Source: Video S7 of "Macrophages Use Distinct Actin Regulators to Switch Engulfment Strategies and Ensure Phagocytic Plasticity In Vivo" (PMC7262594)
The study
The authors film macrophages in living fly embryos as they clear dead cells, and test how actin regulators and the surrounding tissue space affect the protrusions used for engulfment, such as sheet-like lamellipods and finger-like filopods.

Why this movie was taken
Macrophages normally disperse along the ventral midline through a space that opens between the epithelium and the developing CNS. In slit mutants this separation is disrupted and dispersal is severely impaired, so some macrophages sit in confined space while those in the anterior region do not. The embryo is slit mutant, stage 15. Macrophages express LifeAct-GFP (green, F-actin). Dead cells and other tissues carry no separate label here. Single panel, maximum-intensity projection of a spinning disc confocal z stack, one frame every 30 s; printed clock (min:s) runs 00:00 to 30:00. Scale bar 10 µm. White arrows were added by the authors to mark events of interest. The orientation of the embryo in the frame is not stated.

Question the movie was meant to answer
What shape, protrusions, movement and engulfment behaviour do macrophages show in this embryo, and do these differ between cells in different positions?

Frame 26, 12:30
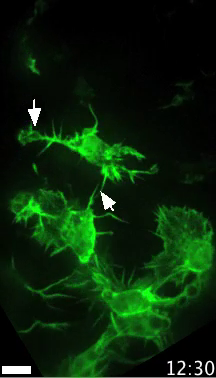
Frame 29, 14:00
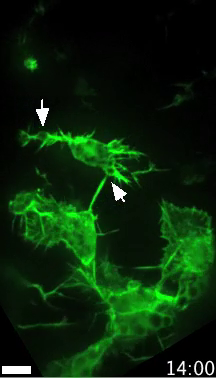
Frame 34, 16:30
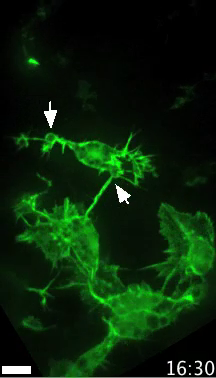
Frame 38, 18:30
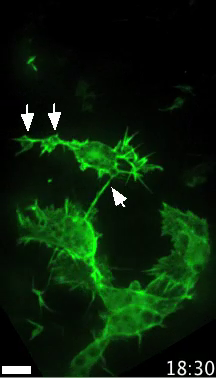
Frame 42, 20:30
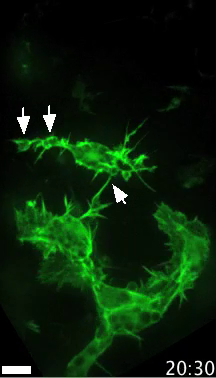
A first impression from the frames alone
Two suspected phagosomes travel inward, meet and stall in the arm without reaching the body. Seen: the inner F-actin-rimmed hollow moves toward the body from about 12:00 to 16:30 and then nearly stops. The outer one forms a ring by 16:00, moves in at about 21:00-24:30, catches up with it, and both stay outside the body. The arm's old tip stays nearly fixed during the outer hollow's run, so this is movement inside the arm. Inference: the arm neck may be narrower than the cargo (3-4 µm), so a confined macrophage could capture but not swallow. Alternatively phagosomes may dock and mature in the arm. The background predicts odd protrusions in confined space, not a delivery bottleneck.

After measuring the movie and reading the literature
Debris rings pause along one macrophage's arm
In one cramped fly macrophage, a ring that looks like captured debris slid about 6 µm along a thin arm and then stayed roughly 6 µm short of the cell body for about ten minutes, while a second ring caught up behind it; why they paused is not known.

First, what could not be tested: this movie shows F-actin only, as a projection. It cannot say whether the rings contain dead cells, whether they are sealed, or why they pause. It is one cell with two rings.

Macrophages in slit mutant embryos work in cramped space and send out thin arms that capture debris. The first reader saw two hollow rings slide inward along one arm, meet and stop before the cell body. The movement is there. The inner ring moved 5.9 µm between 13:00 and 17:30 at 1.3 µm/min, then stayed for 10.5 minutes at 0.02±0.03 µm/min, roughly 6 µm from the body. The outer ring ran 7.1 µm at 2.1 µm/min between 21:00 and 24:30 and stopped about 3 µm behind. A thin thread remained at the old tip, so the ring travelled along the arm. Neither ring was seen to enter the body.

The limits matter. Fits were seeded by eye. Most inner fits before frame 50 and all outer fits before frame 46 are within the 95th percentile of random bright places; identity there rests on continuity and the authors' arrows. The body edge wanders by about 2 µm in total. Both rings creep inward after 28:00.

Is the neck too narrow? At its narrowest it measures 1.0-2.1 µm, but its median width is 1.7-4.8 µm, and one ring in a wild-type stage 12 movie crosses a thin neck in about two minutes. Narrowness is possible, not favoured. Tethering is also possible: a third cargo in this movie sat beside the cell for about 12 minutes before a neighbour pulled it away.

At 27:30 a bright F-actin ring appeared at the inner position for two frames, 1.6 times brighter than before, while the body was steady. It could be actin on a closed phagosome, a renewed cup, or overlap. It does not choose.

The simplest account is run-and-pause transport. Cultured macrophages show it at similar speeds, although there 3 µm phagosomes pause less than 2 µm ones, which speaks against a simple match. Microglia carry phagosomes from branch tips to the soma. None of 3 informative other movies here shows a similar stall, and none is a matched slit control.

The paper arrows both rings and shows them as a still in Fig S1E; I found no mention of the halt or queue in the parts read. What remains new is one example. Corpse and acid markers with hold times in many slit and control arms would decide.

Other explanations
1. Neck too narrow for the cargo, 15%. For: narrowest column half-height width 3-6 px (1.0-2.1 µm, resolution-limited) against rings of about 2.8-3.8 µm. Against: median width of the same stretch is 5-14 px (1.7-4.8 µm), so much of it is not narrow; the inner ring had already travelled 5.9 µm in the arm; in mmc6, 1 control ring passed a thin neck in about 2 min (frames 18-22). That control is stage 12, not slit. Neck deformability and outside pressure were not measured.
2. Cargo still tethered, or arm held by side filopods, 18%. For: spikes grow at the parking site from about frame 50; the bridge cargo in this movie also sat beside the upper cell for about 12 min (frames 28-52) before being pulled away. Against: the outer ring moves 7.1 µm freely. New spikes came well after the inner ring stopped.
3. Rings are gaps between folds or filopods in projection, 12%. For: many early fits are no better than random bright places. Against: round rims exceed that null at frames 50-56 in both rings, and they move.
4. Docking and maturation in the arm: a cause within the main view, not separable from it and untested.
5. Drift or bleaching: disfavoured by body edge staying within 71-77 px and fairly steady body intensity. Focus change within the stack cannot be checked in a projection.

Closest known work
PMC7262594 (source, opened): both rings already arrowed, S1E still; new is only their speed, pause and queue.
PMC5719076 (opened), nearest for the pause: run-and-pause of phagosomes in cultured macrophages, similar speeds. Differs: beads in vitro, no arm; persistent transport at 3 µm.
PMC9674339 (opened), nearest for the setting: zebrafish microglia form phagosomes at branch tips and carry them to the soma, one success at a time with centrosome entry rate-limiting. Differs: the limit concerns phagosome formation, not a later pause, and here two rings sit in one arm.
PMC7744523 (opened): F-actin around phagosomes blocks lysosome fusion; cites Liebl and Griffiths 2009 on transient phagosome actin (not opened).
PMC7612538, PMC4553390, PMC3485219: seen as search results only.
Left as new: one in vivo example of two rings halting one behind the other in a thin macrophage arm.

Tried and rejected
A projected kymograph was too crowded to read. Loss of the inner ring at 24:30, suggested by the dropped arrow, is disfavoured: the place is still fitted as a ring at frames 50-56, but continuity through the spikes cannot be proved. 'Captured but not swallowed' is neither shown nor excluded; I withdraw the earlier statement that the flare argues against it. In mmc5 (scar or arp3 mutant type) one cargo goes from near the tip to the arm base in about 6-7 min and may linger in actin at the base (frames 184-198); too unclear to count as a repeat or as delivery. In mmc9 one ring reaches the body region in about 2 min. Both timings are by eye.

